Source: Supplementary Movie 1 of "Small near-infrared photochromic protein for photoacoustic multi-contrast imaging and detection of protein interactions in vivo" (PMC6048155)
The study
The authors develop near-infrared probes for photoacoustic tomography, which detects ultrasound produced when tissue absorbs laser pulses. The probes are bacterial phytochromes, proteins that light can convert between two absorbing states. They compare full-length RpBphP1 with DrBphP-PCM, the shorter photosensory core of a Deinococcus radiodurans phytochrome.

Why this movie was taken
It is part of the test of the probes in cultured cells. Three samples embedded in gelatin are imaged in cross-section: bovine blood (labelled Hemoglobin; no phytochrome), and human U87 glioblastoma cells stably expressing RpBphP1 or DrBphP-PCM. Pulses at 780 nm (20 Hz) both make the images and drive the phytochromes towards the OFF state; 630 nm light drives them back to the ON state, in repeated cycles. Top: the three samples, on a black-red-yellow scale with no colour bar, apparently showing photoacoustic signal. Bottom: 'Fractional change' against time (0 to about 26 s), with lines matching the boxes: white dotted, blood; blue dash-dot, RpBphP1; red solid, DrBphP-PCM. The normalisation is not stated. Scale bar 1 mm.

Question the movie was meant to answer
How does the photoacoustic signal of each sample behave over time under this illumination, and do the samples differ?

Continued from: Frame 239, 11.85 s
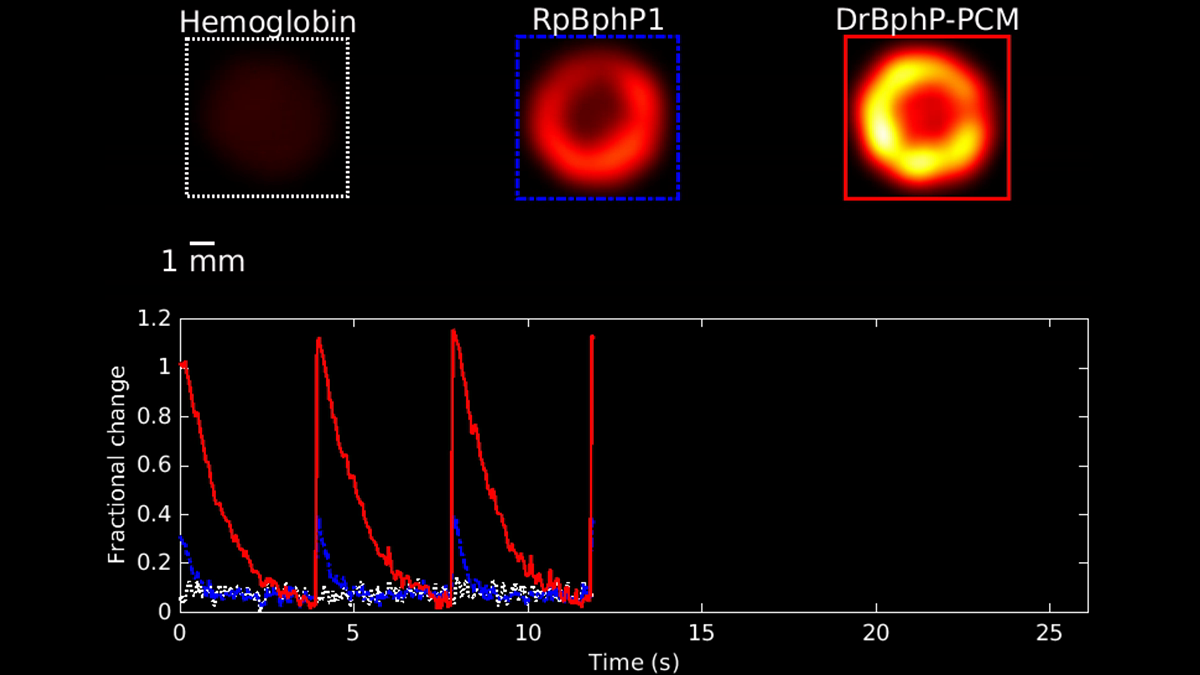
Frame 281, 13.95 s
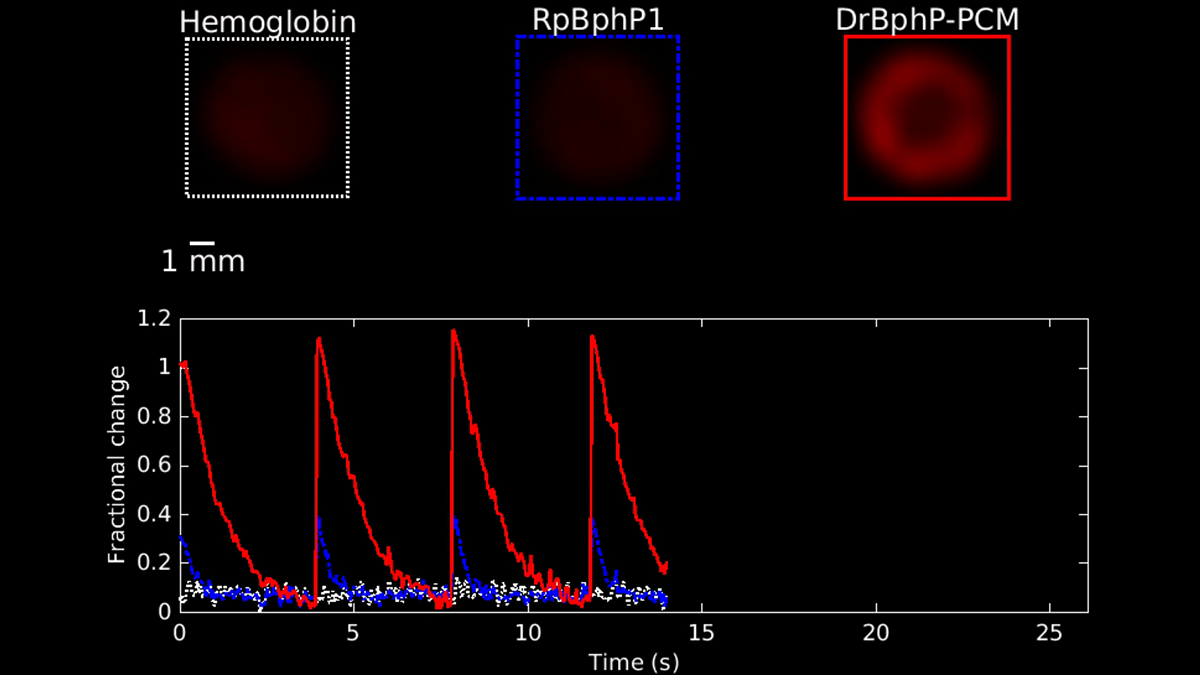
Under the 780 nm pulses, both phytochromes are converting from Pfr to Pr for a fourth time, in the same order as before. RpBphP1 falls from about 0.4 to near blood level in roughly 1 s, and its rim is gone by 13.25 s. DrBphP-PCM then still reads about 0.34 and reaches 0.16–0.2 by 13.95 s, with its rim faint but present. Blood stays near its baseline, so three resets have not visibly blurred the difference between the samples.

DrBphP-PCM halves in about 0.9 s (17–18 pulses), then halves again in about 0.8 s. This is close to a constant fraction of Pfr lost per pulse, but the start is again slower: above the floor, the first ten pulses remove about 3% each and later ones about 5%. The centre does not dim later than the rim, which gives little support for shading of the centre as the cause. The baseline uncertainty still limits this test.

Near 12.5 s the DrBphP-PCM decline pauses at about 0.77 while RpBphP1 rises briefly. This coincidence probably reflects pulse-energy or detection noise rather than Pfr regeneration, because both declines resume at once.

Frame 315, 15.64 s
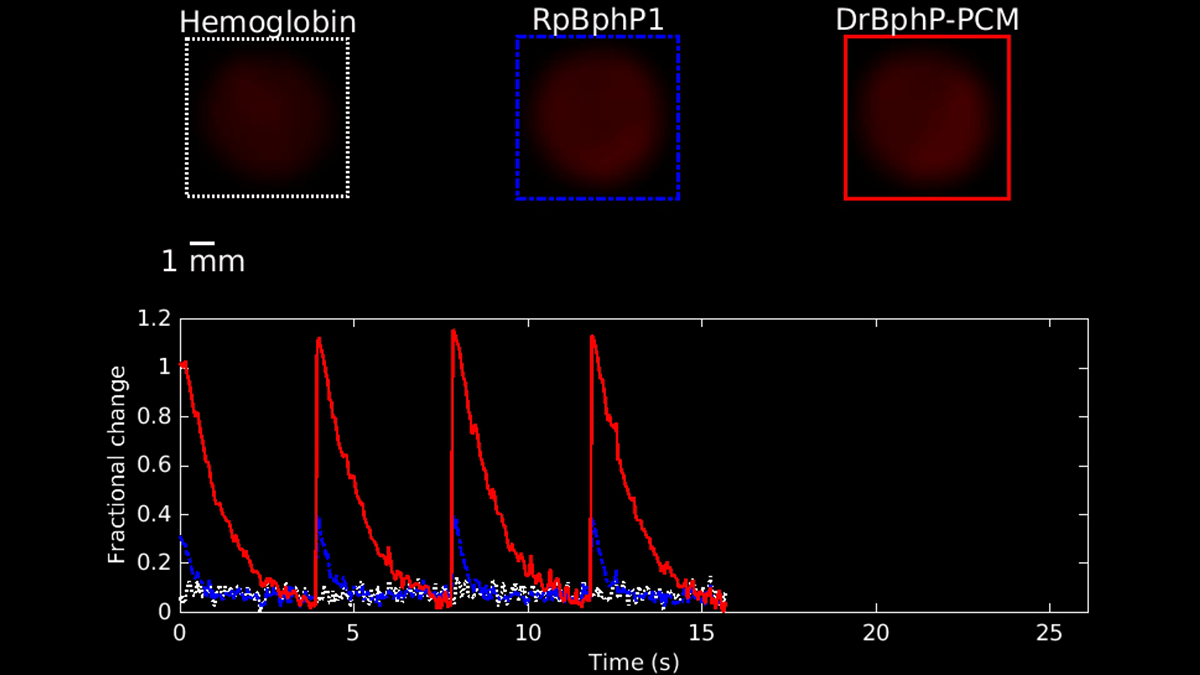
The DrBphP-PCM cells have nearly run out of Pfr again, completing a fourth OFF switch after some 75 pulses. Their trace falls from 0.16–0.2 into the blood range by about 14.7 s and ends near 0.02, and their rim is gone by about 15.1 s. RpBphP1 stays at its floor, and blood keeps fluctuating around its baseline. Three resets have therefore left no visible build-up of protein stuck in an absorbing state.

The lowest points of all four declines now lie at about 0.02–0.04. These dips below blood are brief: averaged over the last 0.7 s of each decline, DrBphP-PCM stays close to RpBphP1, and its OFF image is about as bright as that of blood. A small baseline difference remains possible, but the dips alone do not show one.

At 15.64 s both cell samples brighten to a similar level, with no rise in their traces. A true reset has lifted DrBphP-PCM far more than RpBphP1, so early Pfr or simple averaging of frames should brighten them unequally. Smoothing of the images over neighbouring pulses by a median-type filter fits better. A fourth recovery is not yet shown.

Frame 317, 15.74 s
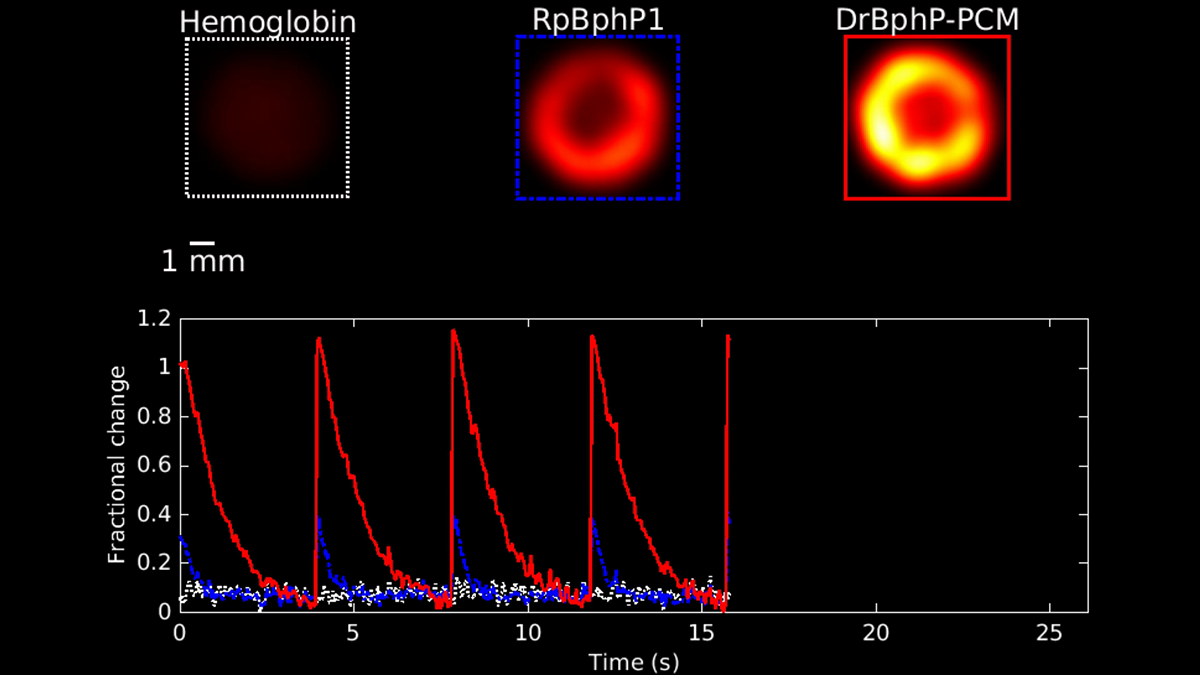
Light at 630 nm has driven both phytochromes from Pr back to Pfr a fourth time, restoring their absorption of the 780 nm pulses. DrBphP-PCM jumps from its floor to about 1.13 in one plotted step at 15.69 s and RpBphP1 to roughly 0.4, and both rims return while blood stays faint. Dark relaxation cannot explain the DrBphP-PCM recovery, because from other work this protein rests in Pr and would drift away from Pfr.

DrBphP-PCM has reset to about 1.12, 1.15, 1.13 and 1.13, with no visible fatigue. RpBphP1 also keeps returning to about 0.4, although it spends most of each cycle at its floor under continued pulses, so that extra exposure causes no visible loss of photoactive protein.

The strongly unequal rise supports the view that the similar brightening at 15.64 s came from video processing, not early Pfr. A fifth decline is not yet clear.

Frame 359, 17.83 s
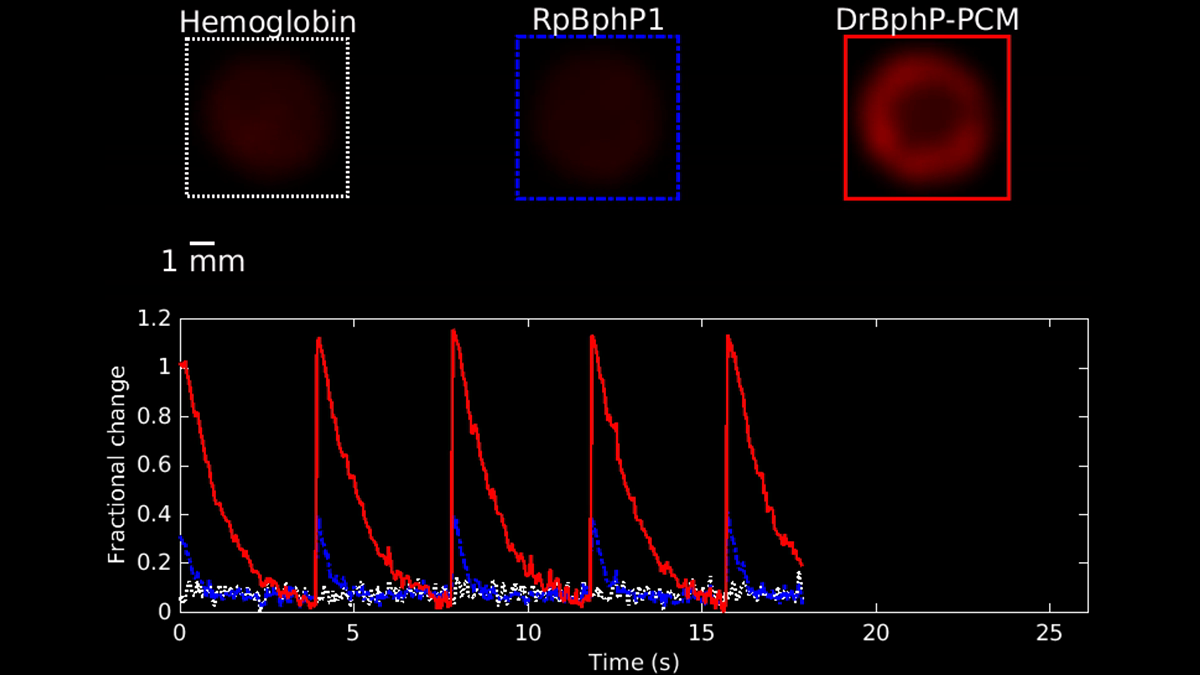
Both phytochromes are being converted from Pfr to Pr by the 780 nm pulses for a fifth time, again at different speeds. RpBphP1 falls from about 0.4 to near blood level within roughly 1 s, and its rim is gone by 17.1 s. DrBphP-PCM halves in about 0.9 s and again in about 0.8 s, ending near 0.19 with a faint rim, much as in the fourth cycle.

The two proteins can also be compared at similar signal. RpBphP1 drops from 0.4 to 0.2 in about 0.4 s (8 pulses), whereas DrBphP-PCM takes about 0.85 s (17 pulses) over the same range. If the traces share a scale, absorption and shading should then be similar, so the slower decay probably reflects less Pfr converted per pulse in DrBphP-PCM. Unequal illumination remains possible.

Blood briefly reaches about 0.16 near 17.8 s without a matching RpBphP1 rise, so this is probably noise in that sample.

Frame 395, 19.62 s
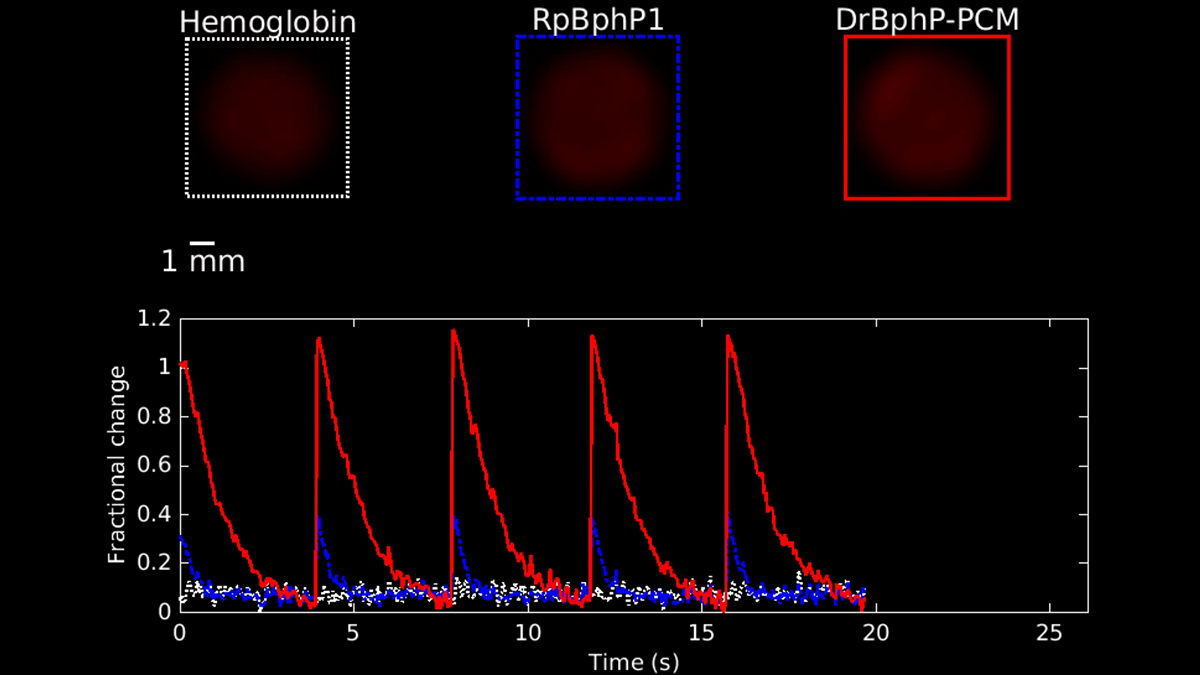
The DrBphP-PCM cells have used up nearly all their Pfr again, completing a fifth OFF switch after some 75 pulses. Their trace falls from about 0.19 into the blood range by roughly 18.7–19 s, then dips briefly to about 0.02. Their rim fades with it and is gone by about 19.0 s. RpBphP1 remains at its floor and blood fluctuates around its baseline. The floor has not risen over five declines, so four resets have left no visible pool of protein stuck in Pfr.

With both proteins mostly OFF, the three samples look nearly alike at 19.33 s. An OFF image therefore identifies neither probe, but subtracting it from an ON image should largely cancel constant absorbers such as hemoglobin, the usual strategy with switchable photoacoustic probes.

At 19.62 s both cell samples brighten to similar levels without a sustained rise in their traces, as before earlier resets, so video processing remains likelier than early Pfr. A fifth recovery is not yet shown.

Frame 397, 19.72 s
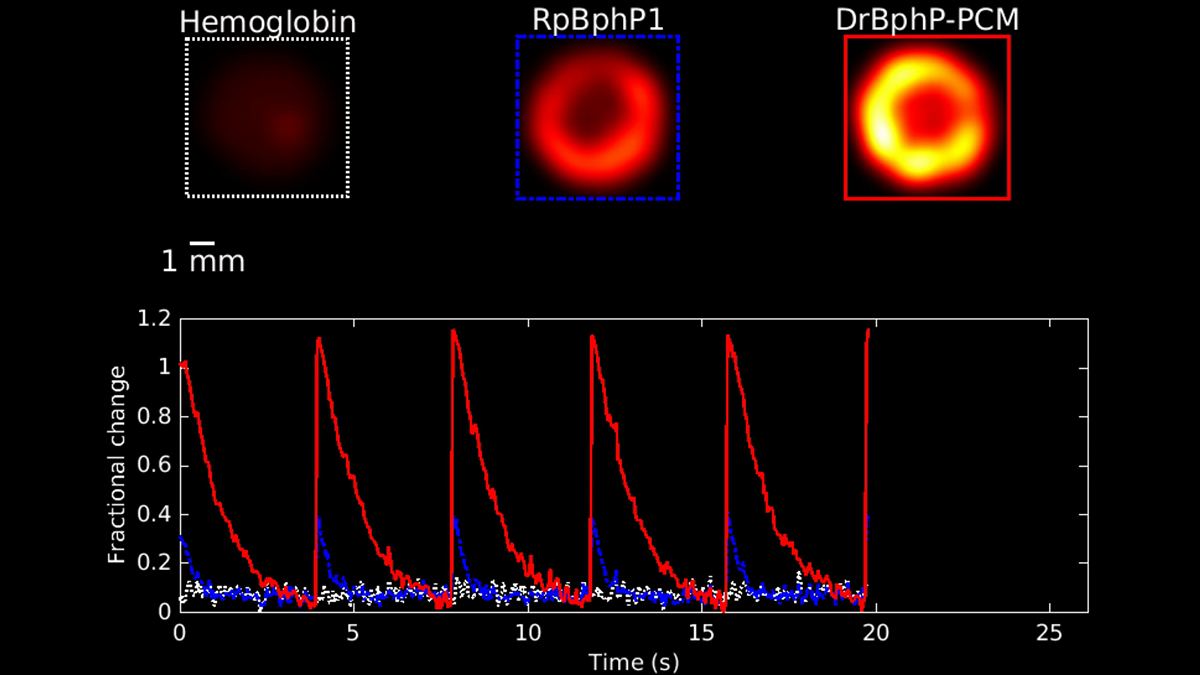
The DrBphP-PCM and RpBphP1 cells are ON again: 630 nm light has returned their phytochromes from Pr to Pfr for a fifth time. At 19.67 s, DrBphP-PCM jumps from its floor to about 1.09 and RpBphP1 to roughly 0.4, and both rims return. DrBphP-PCM has now reset five times to between about 1.12 and 1.15, so repeated isomerisation has visibly cost the cells no photoactive protein or bound biliverdin.

Blood stays faint overall, but a compact brighter spot appears inside it at the reset, about 1 mm from its centre. Hemoglobin has no photocycle, and no earlier reset brought such a spot, so it is probably a clump of red cells or another absorber that drifted in. Its sudden arrival suggests that time passed between these neighbouring points, as expected if the 630 nm exposure is not plotted.

DrBphP-PCM then rises further to about 1.15 by 19.72 s, although 780 nm pulses should already be removing Pfr. Pulse-energy or detection noise is the likelier cause. A step of about 0.06 between neighbouring points is larger than the differences among the reset peaks, so those differences need no biological explanation. A sixth decline is not yet visible.

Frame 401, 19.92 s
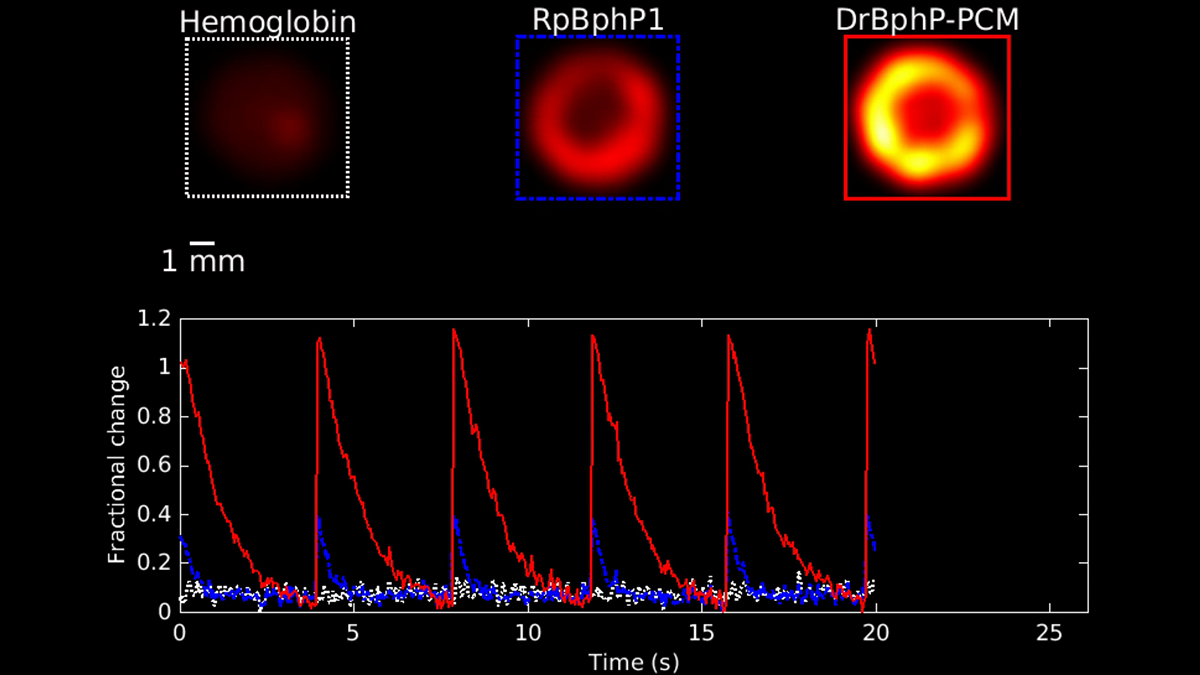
The 780 nm pulses are starting a sixth OFF switch, and the Pfr pool is shrinking proportionally faster in the RpBphP1 cells than in the DrBphP-PCM cells. Over about four pulses, RpBphP1 falls from roughly 0.4 to 0.25 as its rim dims, whereas DrBphP-PCM drops only from about 1.15 to 1.02 and keeps a strong rim. The blood image becomes brighter over the same pulses, about a third above its level before the reset, because the compact spot inside it strengthens. A general loss of laser power is therefore unlikely. The spot is local, so it probably reflects an absorber moving in the blood rather than any switching of hemoglobin.

Allowing for the floors, that is roughly 10–15% of the switchable signal lost per pulse for RpBphP1 and about 3% for DrBphP-PCM. Such fractional losses depend little on how much protein each sample contains, supporting a real difference in switching per pulse, although four pulses give a rough estimate and unequal illumination remains possible.

DrBphP-PCM declines directly after its 1.15 peak, so continued relaxation into Pfr gains no support as the cause of that last rise; noise remains likelier.

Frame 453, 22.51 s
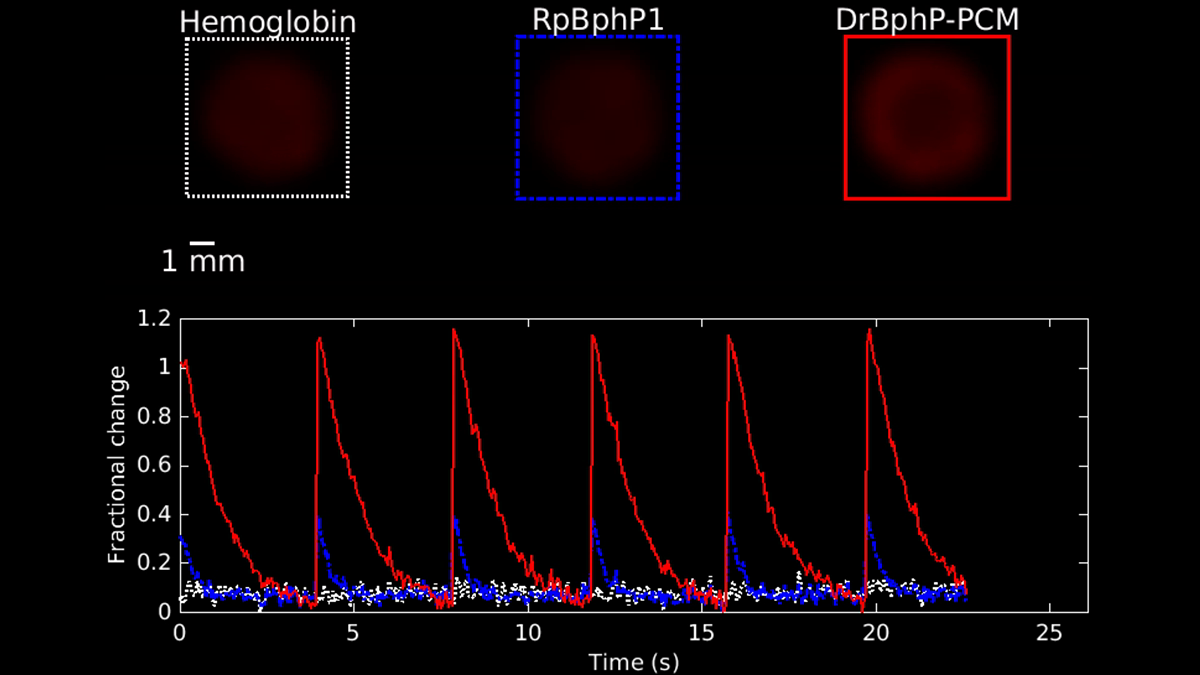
The DrBphP-PCM cells are now nearing the end of a sixth OFF switch, while the RpBphP1 cells finished well before them. RpBphP1 falls from about 0.25 to near blood level by roughly 20.8 s, and its rim is gone by 21.2 s. DrBphP-PCM then still reads about 0.3–0.35, and it reaches about 0.1 with a faint rim by 22.51 s.

The bright spot in blood drifts about 1.2 mm outward over these 2.5 s and fades, so it behaves as a moving absorber in liquid blood, not as a change in hemoglobin itself.

Above its floor, DrBphP-PCM loses about 3% of its signal per pulse over the first ten pulses and roughly 4–5% later, as in earlier cycles. RpBphP1 loses about 11–14%, making its Pfr two to three times as likely to convert per pulse. The DrBphP-PCM decay is close to first-order loss of Pfr apart from the slower start. Shading could contribute to that start, but the sample's centre dims no later than its rim. Unequal illumination of the two samples remains possible. The last stretch is too close to the uncertain floor to test this further.

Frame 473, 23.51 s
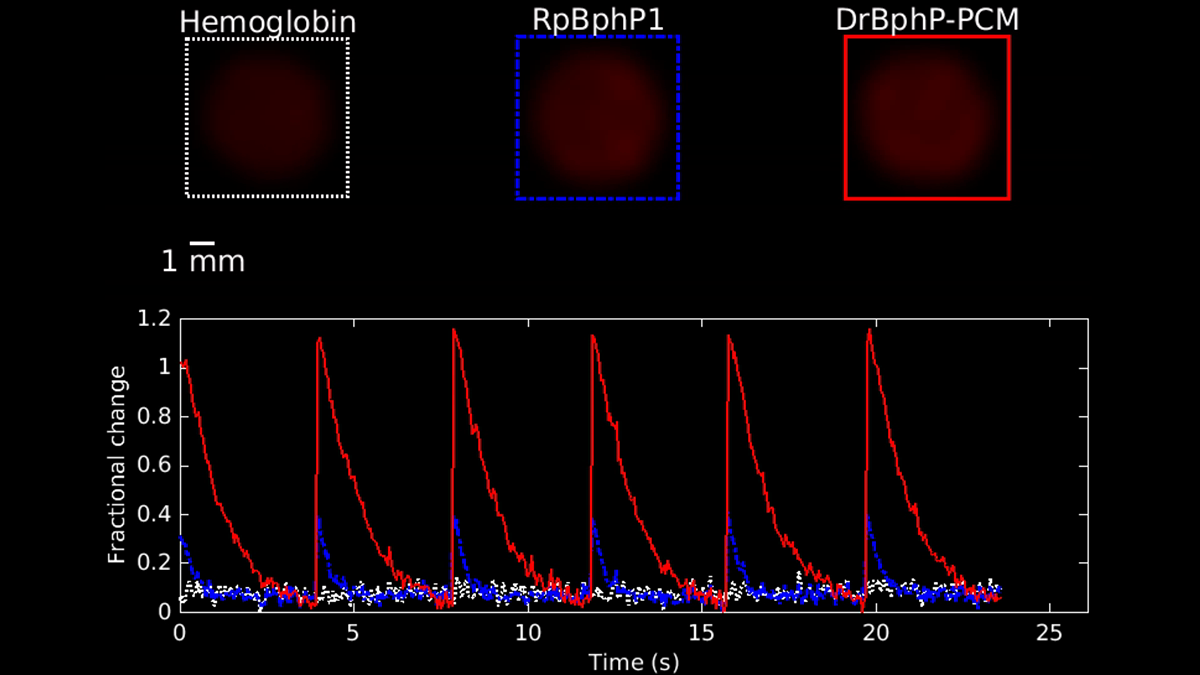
The DrBphP-PCM cells complete a sixth OFF switch, with most of their remaining Pfr converted to Pr. Their trace falls from about 0.1 into the blood range and ends near 0.05, and their rim is gone by about 23.0 s. RpBphP1 and blood stay at their baselines.

The depth of the switch fits the earlier rate: at 4–5% lost per pulse, some 75 pulses should leave only about 2–5% of the switchable signal, too little to separate from noise here. The DrBphP-PCM signal has dropped more than tenfold from its 1.15 peak, so little signal comes from Pr or other cell absorbers, unless the unstated normalisation removed a constant part.

At 23.51 s both cell samples brighten to similar levels while blood does not, again without a clear rise in their traces. Video processing remains likelier than early Pfr, and a sixth recovery is not yet shown.

